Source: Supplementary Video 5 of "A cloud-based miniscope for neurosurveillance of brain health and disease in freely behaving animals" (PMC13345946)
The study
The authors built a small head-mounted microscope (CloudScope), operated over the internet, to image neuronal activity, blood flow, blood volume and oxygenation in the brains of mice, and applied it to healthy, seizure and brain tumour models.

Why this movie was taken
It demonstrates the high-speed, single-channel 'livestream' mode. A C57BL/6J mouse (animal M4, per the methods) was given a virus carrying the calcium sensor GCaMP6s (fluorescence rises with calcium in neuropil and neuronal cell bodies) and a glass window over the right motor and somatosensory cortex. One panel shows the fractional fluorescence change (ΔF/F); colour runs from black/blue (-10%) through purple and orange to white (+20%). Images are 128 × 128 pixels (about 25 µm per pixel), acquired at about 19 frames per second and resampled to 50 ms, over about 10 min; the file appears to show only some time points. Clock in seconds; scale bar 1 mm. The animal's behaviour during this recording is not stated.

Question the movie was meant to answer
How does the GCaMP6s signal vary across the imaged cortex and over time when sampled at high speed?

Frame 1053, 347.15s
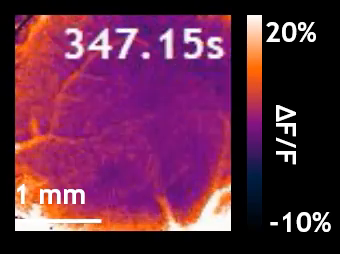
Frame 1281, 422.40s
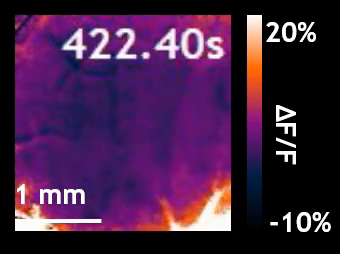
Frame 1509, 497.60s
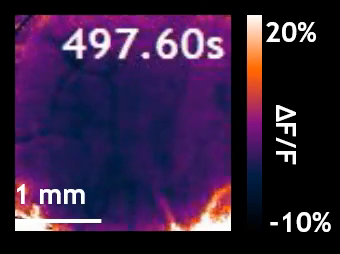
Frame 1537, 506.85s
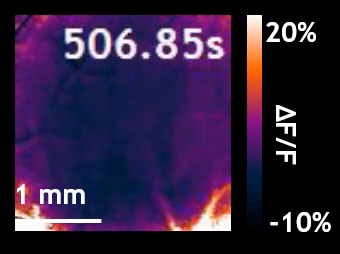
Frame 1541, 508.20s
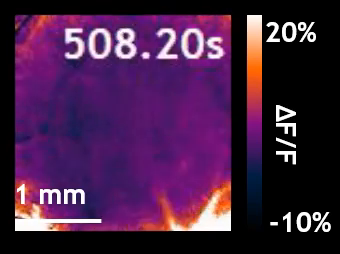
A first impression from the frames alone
A two-minute low state: dim tissue, small fast swings and reversed vessel contrast, ended by a large rise. Seen: tissue and branch contrast begin falling around 332 s. From about 415 to 537 s central cortex lies mostly between about -4% and +3%, fast swings are mostly small, and branches bright at 92-307 s become faint dark lines. A rise to about 15% follows, and the vessels are bright again by 565-582 s. Entry is slow and staged; the tissue part of the exit takes about 15-20 s. Established: pial arteries dilate strongly in REM sleep and constrict on waking, mouse REM bouts often last one to two minutes, and haemoglobin absorbs GCaMP excitation and emission. Inference: a REM-like bout followed by waking would fit the order and duration. A long change of arousal, or displacement, would also fit. If the guess holds, single-channel GCaMP could reveal brain state through vessel contrast alone.

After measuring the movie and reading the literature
A still mouse's cortex dims, then brightens abruptly
In one recording of one mouse, the cortex dimmed by about 9 points for two minutes while its main surface vessel tree returned to the darker look it had at the start, then brightened by about 19 points; a supplementary plot suggests the mouse was still and then began to move, which fits dream (REM) sleep and waking, but no sleep recording was made to prove it.

What cannot be tested comes first. There is no EEG, EMG, behaviour video, blood-volume channel or raw frame for this recording, so sleep stage and vessel diameter stay inferred, and there is one complete low state in one mouse.

The low state is real. Converting colour back to ΔF/F, cortex held near 8% until about 330 s, dipped, recovered to 7%, then fell after 412 s to about -1% until 537 s before climbing to 15%. The authors' 50 ms trace shows the same course. Quieting of fast swings is weaker than first described: clear at 420-480 s on a robust measure, but less so later, and matched at 30-60 s.

The vessels do not invert. Contrast of the large tree falls from about 3 to 0.35, near the 0.04 of the opening, which is apparently the ΔF/F reference. Bright vessels in minutes 1-5 therefore mean less absorption than at the opening. One trunk segment shows a positive net wake/low change, more than a shift would give; displacement still adds relief at both exits.

In the single entry, vessel contrast half-fell 24 s before tissue, although both began to fall together near 332 s. In both exits, at 15.8 and 537 s, tissue rose first and vessels settled later.

Supplementary Fig 7a, drawn to exclude bleaching, plots only minimally mobile periods: minutes 8 and 9 are low and minute 10 has no box. I infer a still animal that then moved. Pial arteries dilate before and through REM and constrict on awakening (PMC9941497), and motor cortex calcium is suppressed in REM. REM is the best single label, about 55%; NREM or deep quiet is not excluded.

In a second animal's 24 h movie, 27 blood-volume surges were found. Raw GCaMP fell in 26 of 27 and flow rose in 26 of 27, so such dimming with more blood recurs. But GCaMP vessel contrast deepened in only 7 of 27, while the green channel's did in 26 of 27. Those surges are unstaged. The idea that GCaMP vessel contrast alone reveals brain state is therefore not supported beyond Video 5.

The paper plots the trace and boxes without comment on the low minutes, and links a comparable episode in another animal (E4*) to sleep or arousal. The biology is known; what is left is one unstaged case. The decisive test is EEG/EMG with the green channel, and vessel diameters in registered raw frames over many bouts.

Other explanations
A. NREM, drowsiness or deep quiet rest, about 20-25%. For: stillness; NREM also dilates arterioles (PMC7758068); slow humps at 470-520 s. Against: NREM brings large oscillations, while 420-480 s is the quietest stretch; MM minutes 2-7 do not look like this, so stillness alone is not enough. Not excluded.
B. Displacement or focus change, about 12% as main cause and certainly a contributor. For: paired relief lines at the exits; a dy component near -0.5 in the low state; no registration described for the livestream data. Against: positive wake/low integral with flanks no lower than -0.38 (one segment); field-wide tissue change; return close to the opening picture. The regression fits the low state poorly (r2 about 0.2).
C. Illumination or exposure drift, under 5%. Against: vessel and tissue time courses differ.
D. Bleaching or heating, under 3%. Against: full recovery and overshoot.
E. Compression or display scaling, under 3% for the low state itself; it does weaken the evidence from faint dark lines.
F. Anaesthesia, under 3%: none is described for this recording, though its absence is not stated.

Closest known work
Nearest: PMC9941497 (opened). Same: dilation before and through REM, diminished oscillations, constriction on awakening with movement. Differs: two-photon diameters, ECoG/EMG staging, head-fixed, no GCaMP. Left as new: only that one unstaged freely moving recording shows a similar order in raw one-channel GCaMP.
PMC7758068 (opened): large blood-volume and arteriole rises in NREM and REM; staged, head-fixed, no GCaMP.
PMC9653484 (opened): widefield GCaMP6s in staged sleep, motor cortex suppressed in REM but somatosensory cortex more active in NREM; no vessel readout in the passages read.
PMC8143210 (opened): pyramidal calcium falls in REM; variance between cells rises, which does not map simply onto a field mean.
PMC13345946 (source, opened): E4* makes the link to sleep or arousal in M2.
PMC6327063 (abstract only): earlier multi-contrast miniscope.

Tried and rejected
- Reversed vessel contrast: rejected for the main tree (0.35 against 0.04 at the opening).
- Pure displacement: a large even part remains, but the low-state fit is poor (r2 about 0.2).
- Frame duplication: none.
- Vessel width: FWHM 5-6 px while contrast went from 2.2 to 3.7; no width change was measured, and 25 µm data pixels cannot resolve one.
- GCaMP vessel contrast in Video 6: negative, 7 of 27 deeper. The same measure on green was positive, 26 of 27. In the top veins GCaMP contrast went the other way (+0.019, SE 0.003), and the lower-right vessel changed in neither channel.
- High-CBF samples without a blood-volume dip have GCaMP +3.4% (n=11); with one, -4.6% (n=19).
- Robust swing measure: only partly supports quieting.
- Dashboard digitising failed.

